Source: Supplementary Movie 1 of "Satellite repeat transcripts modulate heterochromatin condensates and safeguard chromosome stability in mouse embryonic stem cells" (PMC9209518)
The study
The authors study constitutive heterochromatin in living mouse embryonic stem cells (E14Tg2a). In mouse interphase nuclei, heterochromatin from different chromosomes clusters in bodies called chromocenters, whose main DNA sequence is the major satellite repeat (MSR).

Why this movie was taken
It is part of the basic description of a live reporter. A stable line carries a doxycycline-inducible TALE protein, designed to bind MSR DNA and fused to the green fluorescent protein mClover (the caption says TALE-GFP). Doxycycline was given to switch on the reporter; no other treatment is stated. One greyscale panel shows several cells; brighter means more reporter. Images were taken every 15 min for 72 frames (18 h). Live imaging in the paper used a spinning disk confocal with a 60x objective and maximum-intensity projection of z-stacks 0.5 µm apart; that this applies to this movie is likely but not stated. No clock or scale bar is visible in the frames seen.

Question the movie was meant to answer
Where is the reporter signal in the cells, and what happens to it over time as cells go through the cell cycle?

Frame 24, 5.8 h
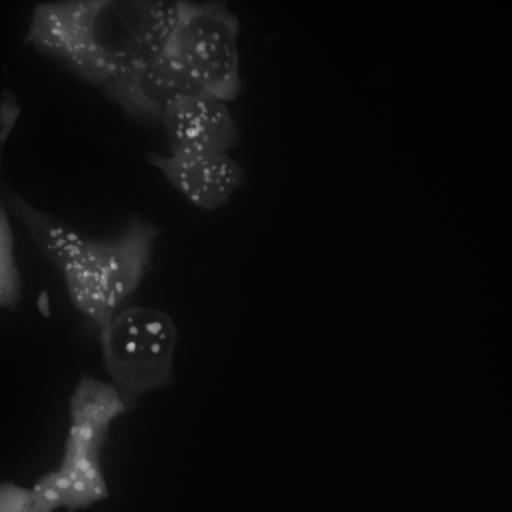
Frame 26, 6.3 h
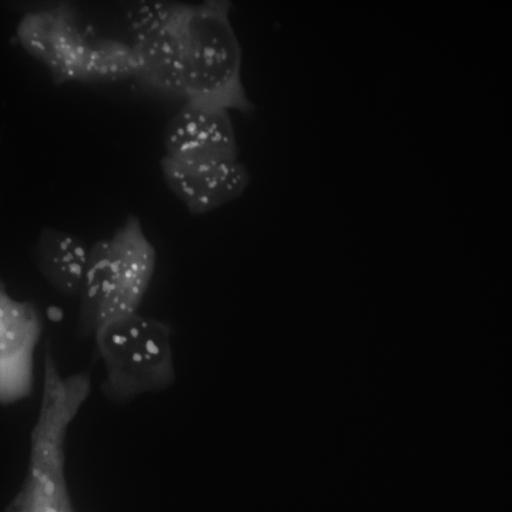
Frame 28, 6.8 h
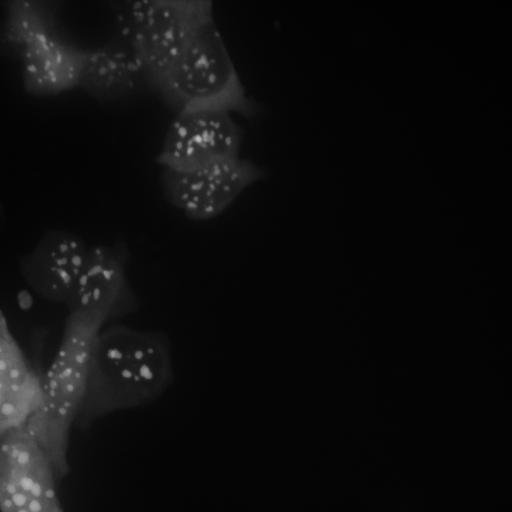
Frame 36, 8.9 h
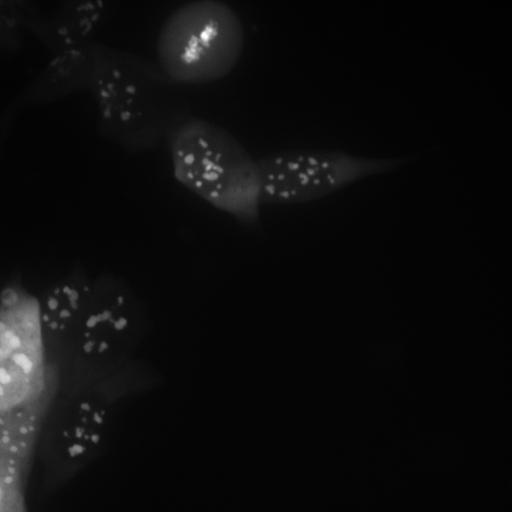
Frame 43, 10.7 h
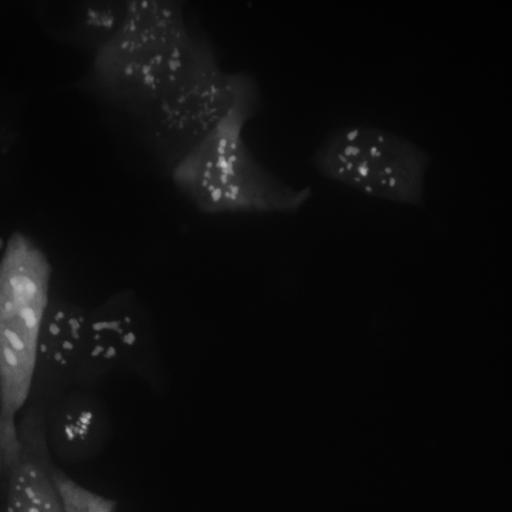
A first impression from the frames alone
A joined arc of satellite bodies keeps its form for about 10 h, then partly separates. Frames: elongated, linked bodies curve around a darker area, straighten into a bar, turn with the nucleus and remain recognisable from about 5.8 h until 15.5 h, then yield rounded bodies and a shorter rod. A liquid-like compartment would be expected to round up far sooner, so persistence suggests gel-like or tethered contacts. Inference: a nucleolar surface, lamina attachment or TALE crosslinking could hold the shape. Later separation indicates touching without complete mixing.

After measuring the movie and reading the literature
One rod-shaped chromocenter keeps its shape nine hours
In one mouse stem cell nucleus, a joined rod of satellite DNA stayed long and thin for about nine hours while the nucleus turned, and then lost a part; why it did not round up is untested.

Pericentromeric satellite blocks of several mouse chromosomes cluster into chromocenters. The source paper calls those of embryonic stem cells liquid-like. An unconstrained liquid body should round up; the first reader noticed one that did not.

What is missing comes first. There is no 3D stack of this nucleus, no half-bleach, no nucleolar or lamina marker, no reporter-free live control, and no joined rod was caught rounding up to show how fast relaxation normally is. The cause is therefore inferred.

The observation itself holds, for one body in one nucleus. An arc of joined satellite bodies can be followed from frame 26 to 62, 9 h. Its aspect ratio stays at a median of 3.8 without decline, at a length of 30-34 px, while most other bodies nearby measure 1.1-1.8. It loses a thin bridge on one side, then its far lobe at about 15.5 h. Of three nuclei measured, only this one sustains such a body; its sister has a shorter rod and the isolated neighbour has none. A census of the movie found five elongated tracks of 2 h or more: two pieces of this arc, the sister's rod and two wrong links. Long-lived rods are thus rare here and confined to a sister pair not seen to divide again, so a special cell state is a real rival.

After allowing for a turn of about 110 degrees, the whole pattern of bodies is roughly kept, though the poorest matches overlap the null. The likeliest reading is that chromatin throughout this nucleus is held in place and the arc is several blocks in contact within it. Reporter exchange in about 30 s does not contradict this, since it measures protein turnover. Against it, the paper scores a third to a half of chromocenters in cleavage or coalescence within 20 min. The unequal lobe brightness may be optical and later evens out. Projection, nucleolar moulding (unreadable) and a very slow liquid stay open.

A rod in movie 2a stays a rod when turned in 3D, but becomes less elongated. Supplementary Fig. 1a shows another for 3-4 h, uncommented. A reviewer requested rounding times, which were not supplied.

The principle is published: HP1-DNA condensates with long DNA stay aspherical while protein exchanges, fibroblast chromocenters resemble polymer globules, and condensed chromatin is solid at this scale. What remains new is one measured nine-hour case in a living stem cell: a caution for a simple liquid picture, not a refutation.

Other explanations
1) Unconnected foci in projection or touching below resolution. FOR: no z data here. AGAINST: one component through ~110 degrees of in-plane turn, though in-plane turning cannot exclude stacking; the 2a rod survives 3D rotation, but is another cell. About 0.12. 
2) Moulding on a nucleolus or lamina, a subtype of the best explanation. FOR: bodies ring a dark centre and the arc first curves round it. AGAINST: it straightens to a bar (frames 43-46); compression hides the background, so no nucleolus is confirmed. About 0.25 as main cause. 
3) Reporter crosslinking. FOR: no reporter-free live control. AGAINST: described as monomeric and fast-exchanging; chromocenter number and diameter unchanged by doxycycline in fixed cells, which does not test rounding time. About 0.08. 
4) Special state of this sister pair (slow cycle, arrest or differentiation). FOR: the only two nuclei with rods lasting 2 h or more in the census are sisters, and neither is seen to divide from 3.6 h to the end, while the isolated neighbour does. AGAINST: rods also in Supplementary Fig. 1a and movie 2a, other cells. About 0.25 as a contributor. 
5) A liquid with rounding time well above 9 h: cannot be told from a gel here.

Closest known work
Nearest: PMC7932698 (Keenen 2021, selected passages opened). HP1alpha-DNA condensates with 9 kbp DNA do not finish coalescing in an hour and stay aspherical; DNA stays in territories while HP1 exchanges fast; it also cites heterochromatin domains static for hours in cells. Same principle; differs in purified components. 
PMC7163299 (Erdel 2020, selected passages opened): mouse fibroblast chromocenters resemble collapsed polymer globules rather than HP1 drops; hours-long shape tracking not seen in those passages. 
PMC8557566 (review, selected passages opened): condensed chromatin in living cells is solid on the mesoscale; chromatin globules touch without merging. 
PMC10716162 (abstract only): TALE-labelled major satellites in oocytes coalesce into chromocenters and associate with the nucleolus. 
Left as new: one measured 9 h shape lifetime in a living mouse ES cell line described as having liquid-like chromocenters.

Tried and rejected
Nucleolar hole in the dim background: unreadable through compression blocks. Seeded segmentation leaked at frames 25 and 33 and cut the arc at frame 30. Rotation tracking unreliable before frame 32. Per-body census of the nucleus missed or split the arc in frames 56, 58 and 62, where the seeded overlays were used. Movie 2a rod could not be separated from touching bodies in 4 of 15 sampled frames. Automatic linking broke the arc at frames 51-52 and lost it outside 34-63; two other long tracks were wrong links. Lobe brightness as proof of unmixed DNA rejected. Generality to ES cells rejected on the count.

